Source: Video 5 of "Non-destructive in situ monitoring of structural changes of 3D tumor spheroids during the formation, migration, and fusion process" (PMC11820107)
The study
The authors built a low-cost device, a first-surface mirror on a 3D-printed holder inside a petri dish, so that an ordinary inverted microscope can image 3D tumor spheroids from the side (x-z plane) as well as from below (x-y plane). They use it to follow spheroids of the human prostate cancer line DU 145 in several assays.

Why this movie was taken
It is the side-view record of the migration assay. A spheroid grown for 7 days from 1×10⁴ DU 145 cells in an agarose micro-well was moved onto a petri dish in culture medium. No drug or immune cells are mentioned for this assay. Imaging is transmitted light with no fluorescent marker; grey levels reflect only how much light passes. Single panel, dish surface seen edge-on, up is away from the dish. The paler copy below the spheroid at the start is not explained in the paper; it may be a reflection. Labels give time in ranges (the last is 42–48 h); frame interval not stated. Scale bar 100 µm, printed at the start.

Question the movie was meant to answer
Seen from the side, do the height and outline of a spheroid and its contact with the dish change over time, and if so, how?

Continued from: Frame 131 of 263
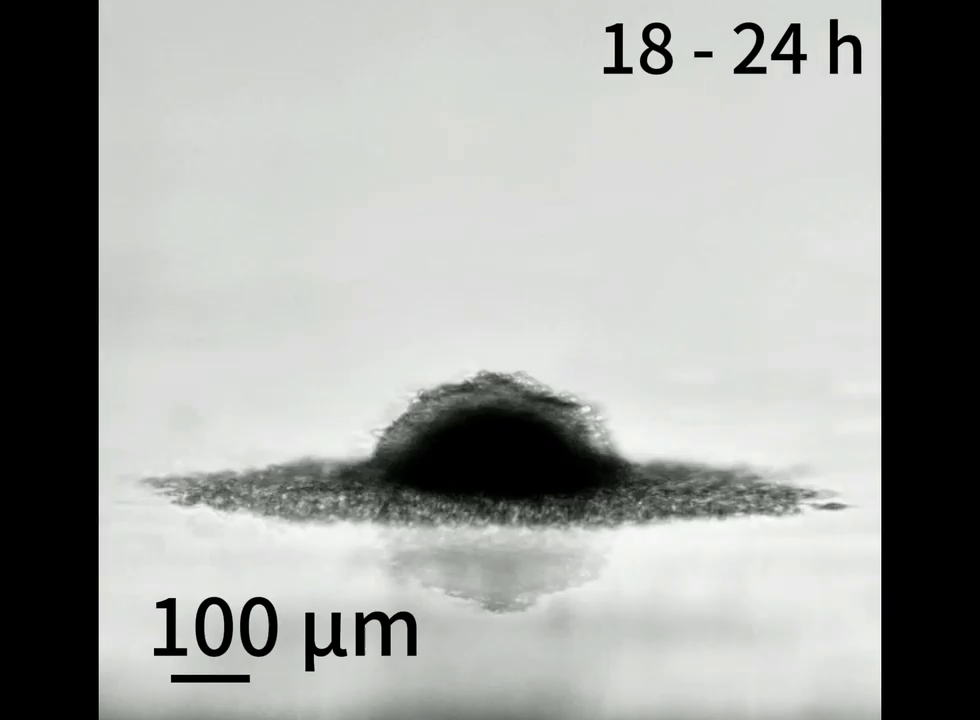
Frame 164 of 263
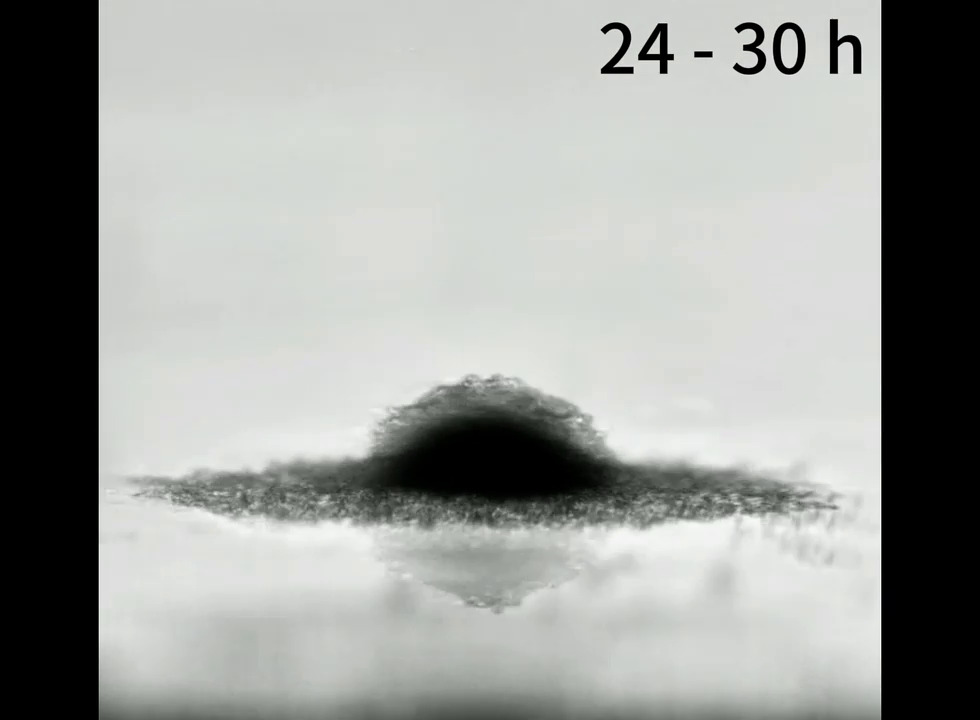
The cell sheet has nearly stalled, but its margin has caught up with the cell that led it. The spindle-shaped cell stays in place while the sheet's edge closes the gap behind it, so it now forms the sheet's tapered tip. Followers probably moved in behind a leader, and collective movement remains the better reading. Overall span grew by only a few percent at most, to between 2.8 and 3 times the dome's width, and dome height fell by about 2%, close to tracing error.

Activity also shows at the dome's surface. Its rim stays ragged, with cell-sized bumps on the summit and shoulders that recur and appear in the paler copy too, consistent with surface cells rounding up or loosening, though shedding is not seen. A few rounded bodies also stand on the sheet near the other margin. The peaked, draining outline I suggested did not persist.

Blurred specks beyond one margin appeared abruptly around the 24 h label change, so debris is likelier than migrating cells. A balance between edge traction and cohesion, or depleted supply, could explain the slowdown.

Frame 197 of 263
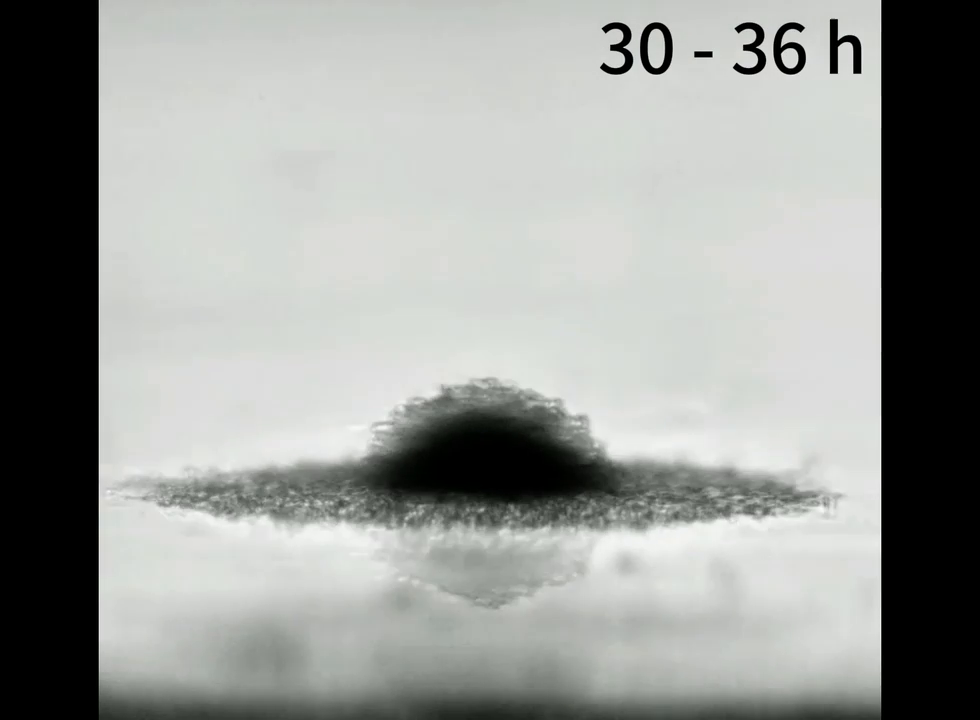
The spheroid has settled into a near-steady shape: the sheet has almost stopped advancing while a cohesive, multilayered dome persists above it. One margin still creeps outward by a few percent of the dome's width, with a thin process at its tip, while the other stays put, so total span rises by only 1–2% and remains close to three times the dome's width. Any remaining outflow must be small: the dome's width is unchanged, and its top and mirrored copy suggest a height loss of about 3% at most, near tracing error. Cohesion and crowding may now nearly balance traction at the edge.

Surface cells remain active. The dome's rim is increasingly stepped and serrated by cell-sized bumps that change place from moment to moment, and the copy shows similar roughness. Rounded bodies now line the sheet's far side near the creeping margin, and a small refractile body sits just ahead of it. These are probably cells rounding, dividing, dying or loosening, but none is seen to divide or leave.

The specks beyond the other margin vanished abruptly, without joining the sheet, which strengthens the debris reading over migrating cells.

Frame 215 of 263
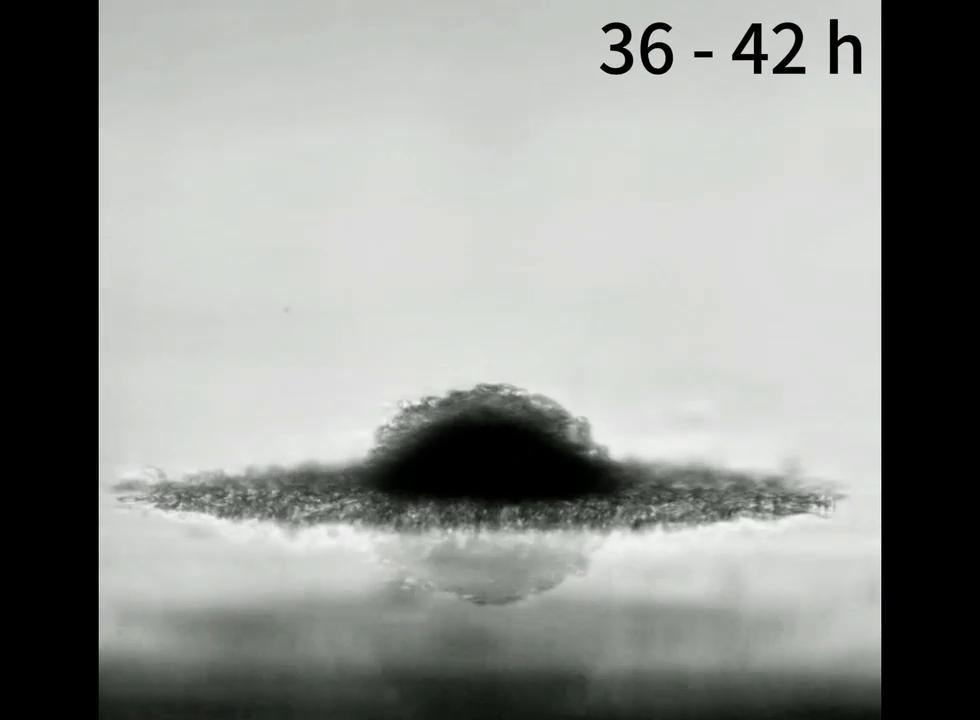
The spheroid remains close to a plateau: a cohesive dome persists on an attached sheet about three times its width, and the dome's base is unchanged. One margin still edges outward by a few percent of the dome's width. There a thin process lengthens and ends in a small, bright-centred swelling, probably a single cell reaching ahead of its neighbours. The other margin stays in place, so traction at the sheet's edge is nearly, but not everywhere, balanced by cohesion and crowding.

The dome's surface changes more. Single rounded cells bulge at the summit for much of the interval, then the top becomes smoother and rounder, and the copy loses its point too. Those cells probably flattened, reintegrated or moved along the surface. Division-related rounding or shedding is possible, but neither is seen. The dome's height drops by about 4%, late, as the summit bulge disappears, so this is local remodelling more than renewed outflow.

The rounded bodies on the sheet near the creeping margin persist while shifting in shape and place, perhaps loosely attached or dividing cells. The core looks larger, but under dimmer light, so denser packing is not shown.

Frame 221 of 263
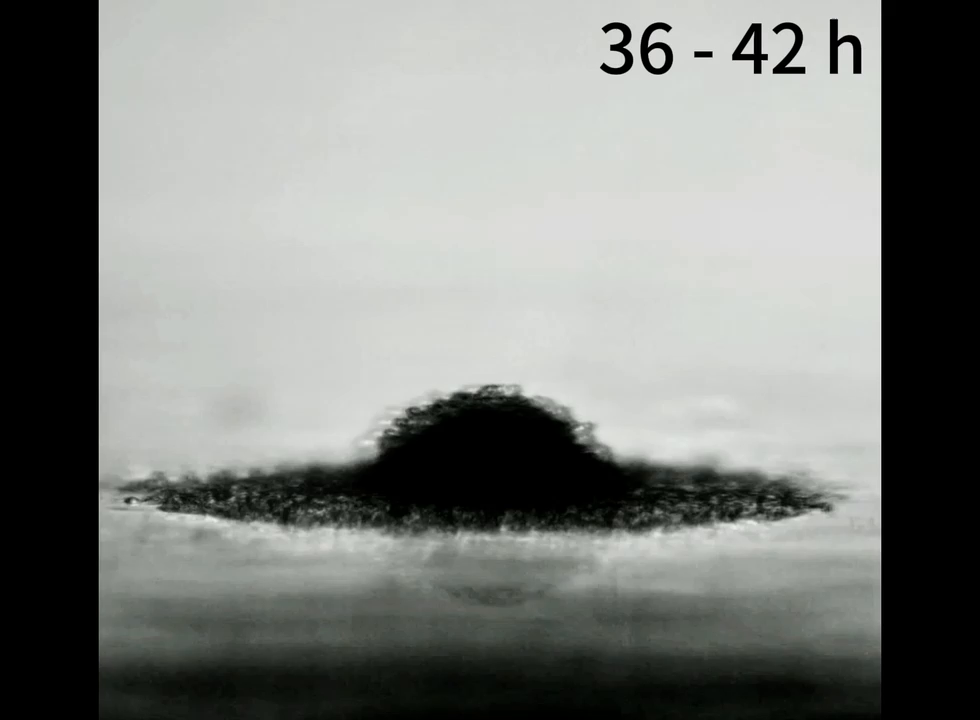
The spheroid stays near its plateau, with traction at the sheet's edge still roughly balanced by cohesion and crowding. The sheet spans about three times the dome's width, the dome keeps its height and base, and both tips move by no more than the small shifts of the view. Any outflow from dome to sheet is too small to see over this short interval.

The clearest change is at one margin. The single cell reaching ahead of the sheet gathers into a compact, rounded body with a bright centre, joined to the sheet by a narrow neck. It may be contracting its front, rounding before division, or loosening, and nothing here separates these. Rounded bodies standing on the sheet just behind it stay in place, turning from bright-rimmed to dark as the light changes, so they have not flattened or left. A blurred body near the other margin does fade, perhaps by leaving focus. No division or detachment is seen.

The core's sudden spread toward the dome's rim comes with darkening of the whole scene, so it does not show compaction or death. The copy also fades, so it gives no firm check on height.

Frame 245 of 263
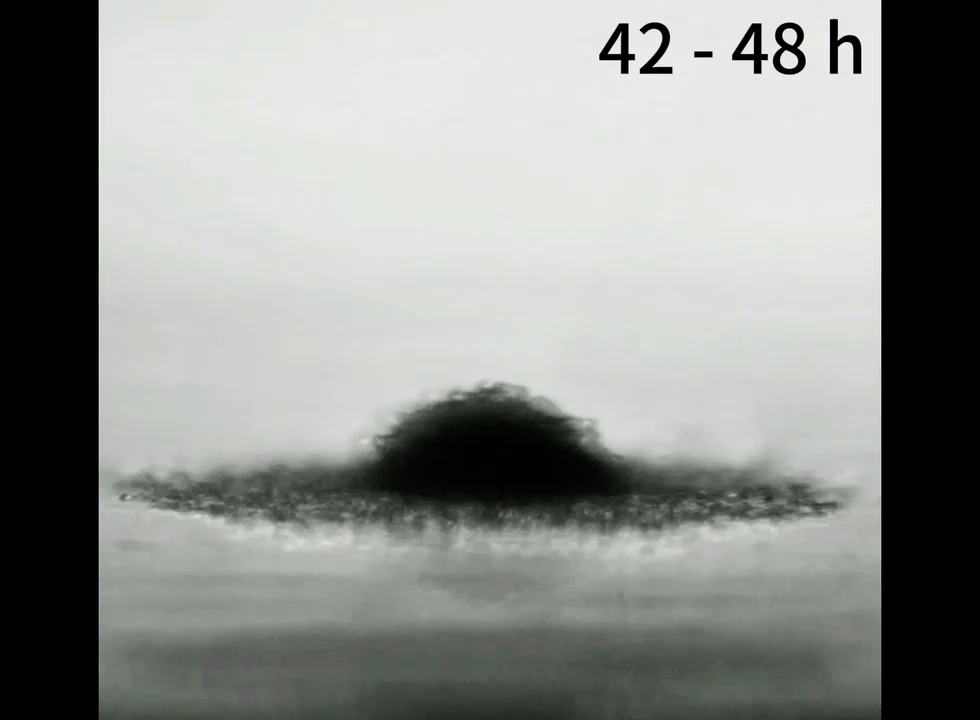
The spheroid holds its plateau into the last time window: edge traction, cohesion and crowding still appear roughly balanced. The sheet spans about three times the dome's width. One tip may have gained a cell's width or less, so total span rises by about 2% at most, close to tracing error. The dome keeps its height and base, so no outflow from it is visible.

Cells on top continue to rearrange in place. Small cell bumps roughen the dome's summit again, while a cluster on one shoulder stays put and bound. The rounded cell at the tip of one margin and the bumps behind it also persist, still attached. Near the other margin a blurred body rises above the far part of the sheet again and persists, though fainter at the end. It is probably a rounded or loosely attached cell or small group, possibly dividing or dying. Its return after fading fits going in and out of focus or repeated rounding better than lasting departure.

The paler sheet and smaller-looking core accompany brighter light and softer focus, so they do not show thinning or loosening.

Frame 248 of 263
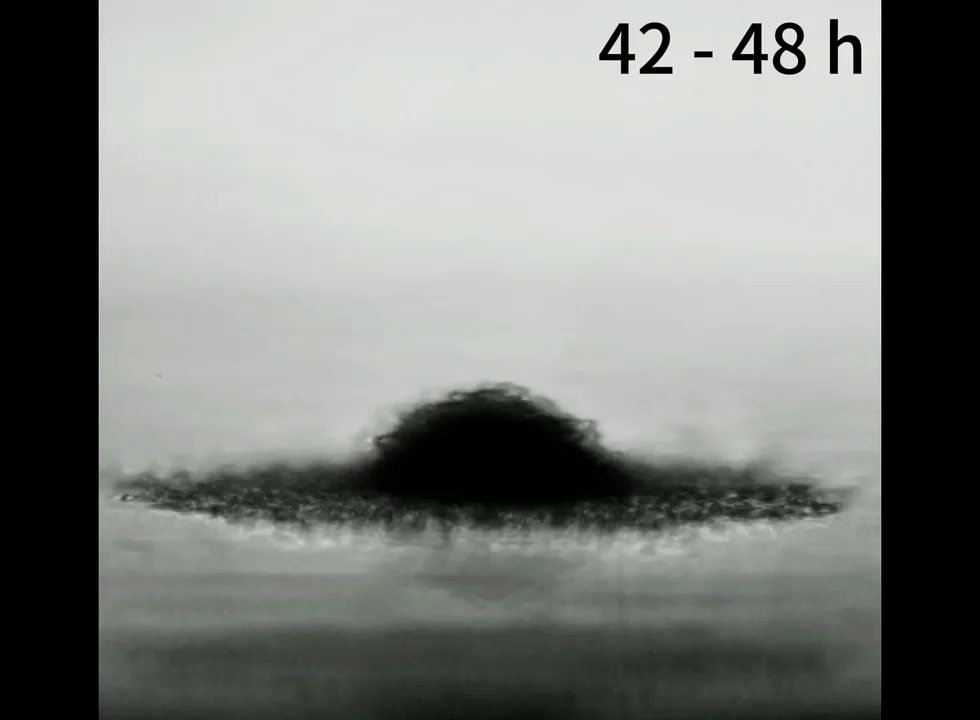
The spheroid did not visibly change over these few frames: a cohesive dome still sits on an attached sheet spanning about three times its width. Both sheet tips, the dome's height and its base stay in place within tracing error, so edge traction is still probably balanced by cohesion and crowding, with no detectable outflow from the dome.

The surface cells also hold their positions. The bumps at the summit, the cluster on one shoulder and the blurred body above the far part of the sheet all persist, so these cells remain bound or loosely attached, with no shedding or division seen. Their slight differences in outline are too small to count as rearrangement.

The opaque core seems to expand toward the rim, but sheet and background darken with it, so dimmer light explains this better than compaction or death. It also supports reading the earlier, smaller-looking core as an effect of brighter light.

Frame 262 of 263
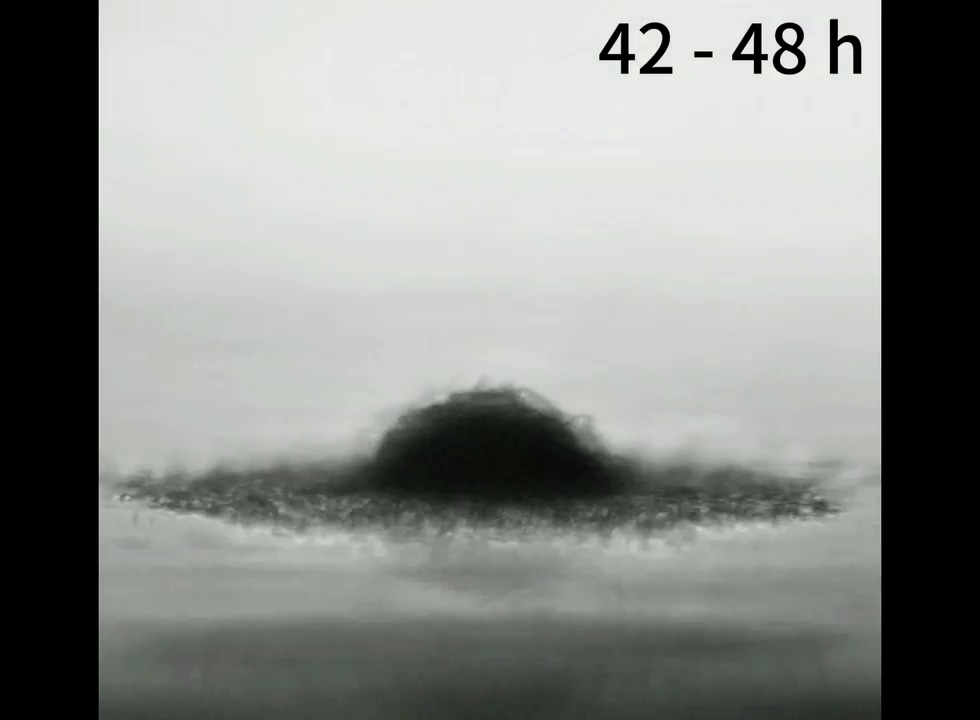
The spheroid ends the recording at its plateau, a cohesive multilayered dome on an attached sheet about three times its width. Sheet tips, dome height and base stay within tracing error, so edge traction is probably still balanced by cohesion and crowding, with no detectable outflow. One tip now lies almost at the edge of the view and faint material shows beyond the other, so very slow spreading could escape notice.

Only the surface cells may be shifting. The shoulder cluster stays bound, while the summit bumps soften and a small point rises there. The body above the far sheet gradually fades; it may have flattened, drifted off or left focus, and no shedding or division is seen. The paler core and sheet come with brighter, softer imaging, not loosening.

Over the whole movie, the spheroid traded height for contact: dome height fell from about 0.8 to about 0.45 of its width, while contact grew from under half the body's width to about three times it. Most spreading came early, consistent with adhesion-driven collective migration that cohesion keeps from fully flattening the dome.

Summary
A DU 145 spheroid is held together by cell–cell adhesion and probably cortical tension, while attachment to the dish lets basal cells pull outward. DU 145 spheroids are known to carry E-cadherin at their cell borders [PMC6406374]. This one began as a compact ball, its height about 0.8 of its width, on a narrow base. Within 0–6 h the basal cells attached, the contact widened, and a continuous skirt of cells spread on both sides to just over twice the body's width as the dome above lowered. Integrin adhesions and lamellipodia probably drove this, though neither is resolved. Spreading then slowed, reaching about 2.5 times the dome's width by 12 h. During 18–24 h a single spindle-shaped cell moved ahead of one margin, and the sheet then closed up behind it. From 24 to 48 h the span stayed near three times: one margin crept outward by only about a tenth of the dome's width, the other stayed put, and the dome lost less than a tenth of its height. Cells on the dome and sheet kept rounding and shifting. The spheroid ended as a multilayered dome, its height about 0.45 of its width, on an attached, apparently collective sheet. Changes in the core's darkness followed the lighting and say nothing firm about its condition.

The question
Yes, all three change. Height falls by a little under 40% after allowing for the early enlargement, mostly in the first 12 h. The outline goes from a ball with undercut flanks (frame 1) to a steep dome with a skirt (frame 59), then a low dome on a broad sheet (frames 130, 215 and 262). Contact grows about six- to sevenfold, and most of that is in place by 18–24 h. In the authors' Video 4, DU 145 cells in an agarose micro-well gather and round up over 80 h without a skirt, which fits the dish surface being what triggers spreading, though that culture was at an earlier stage.

The movie answers clearly for direction and order, but only partly for amounts. The first 0–6 h picture (frame 32) is the opening still enlarged, so the start is one time point. Viewing angle and lighting change, the scale bar does not follow the zoom, and the late sheet nearly fills the view. One tip lies almost at its edge and faint material shows beyond the other in frame 262, so the plateau could hide slow spreading.

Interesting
1. Spreading stalls while a dome remains (frames 130–262). If the sheet is round and playback even, the area gained in 6–12 h was roughly a third of that in 0–6 h, and later gains were smaller still. Cell aggregates on fibronectin are described as gaining area at a steady rate [PMC5691206], so this one slows more. Breast carcinoma spheroids that keep a central cap early in spreading were likened to contractile, partly wetting drops [PMC12442610], and cohesion may act similarly here. I am fairly sure of the slowdown and unsure of its cause. Weakening E-cadherin, inhibiting myosin or varying the adhesive coating, in a wider field, would test it.

2. The dome may supply most of the sheet. Treating both as round, the volume lost from the dome would cover the sheet in a layer only about 1.5–2% of the dome's width thick, roughly one flattened cell. Outflow might therefore suffice with little division. Confidence is low, since the geometry is rough. Labelled nuclei, tracked with and without a division blocker, would test it.

3. Single cells lead the margin. One spindle-shaped cell moved ahead and was caught up (frames 122–137), and at the opposite margin another extended, then rounded up while still joined by a neck (frames 208–221). I am fairly sure of the shapes and unsure whether these are leaders or loosening cells. Labelled membranes and junctions viewed from below would tell.

4. Cells on the dome and sheet bulge and shift late (frames 131–262). They may be rounding for division, dying or loosening. I am fairly sure of the roughness and unsure of its meaning. Live markers for mitosis and caspase activity, plus collection of shed cells, would separate these.

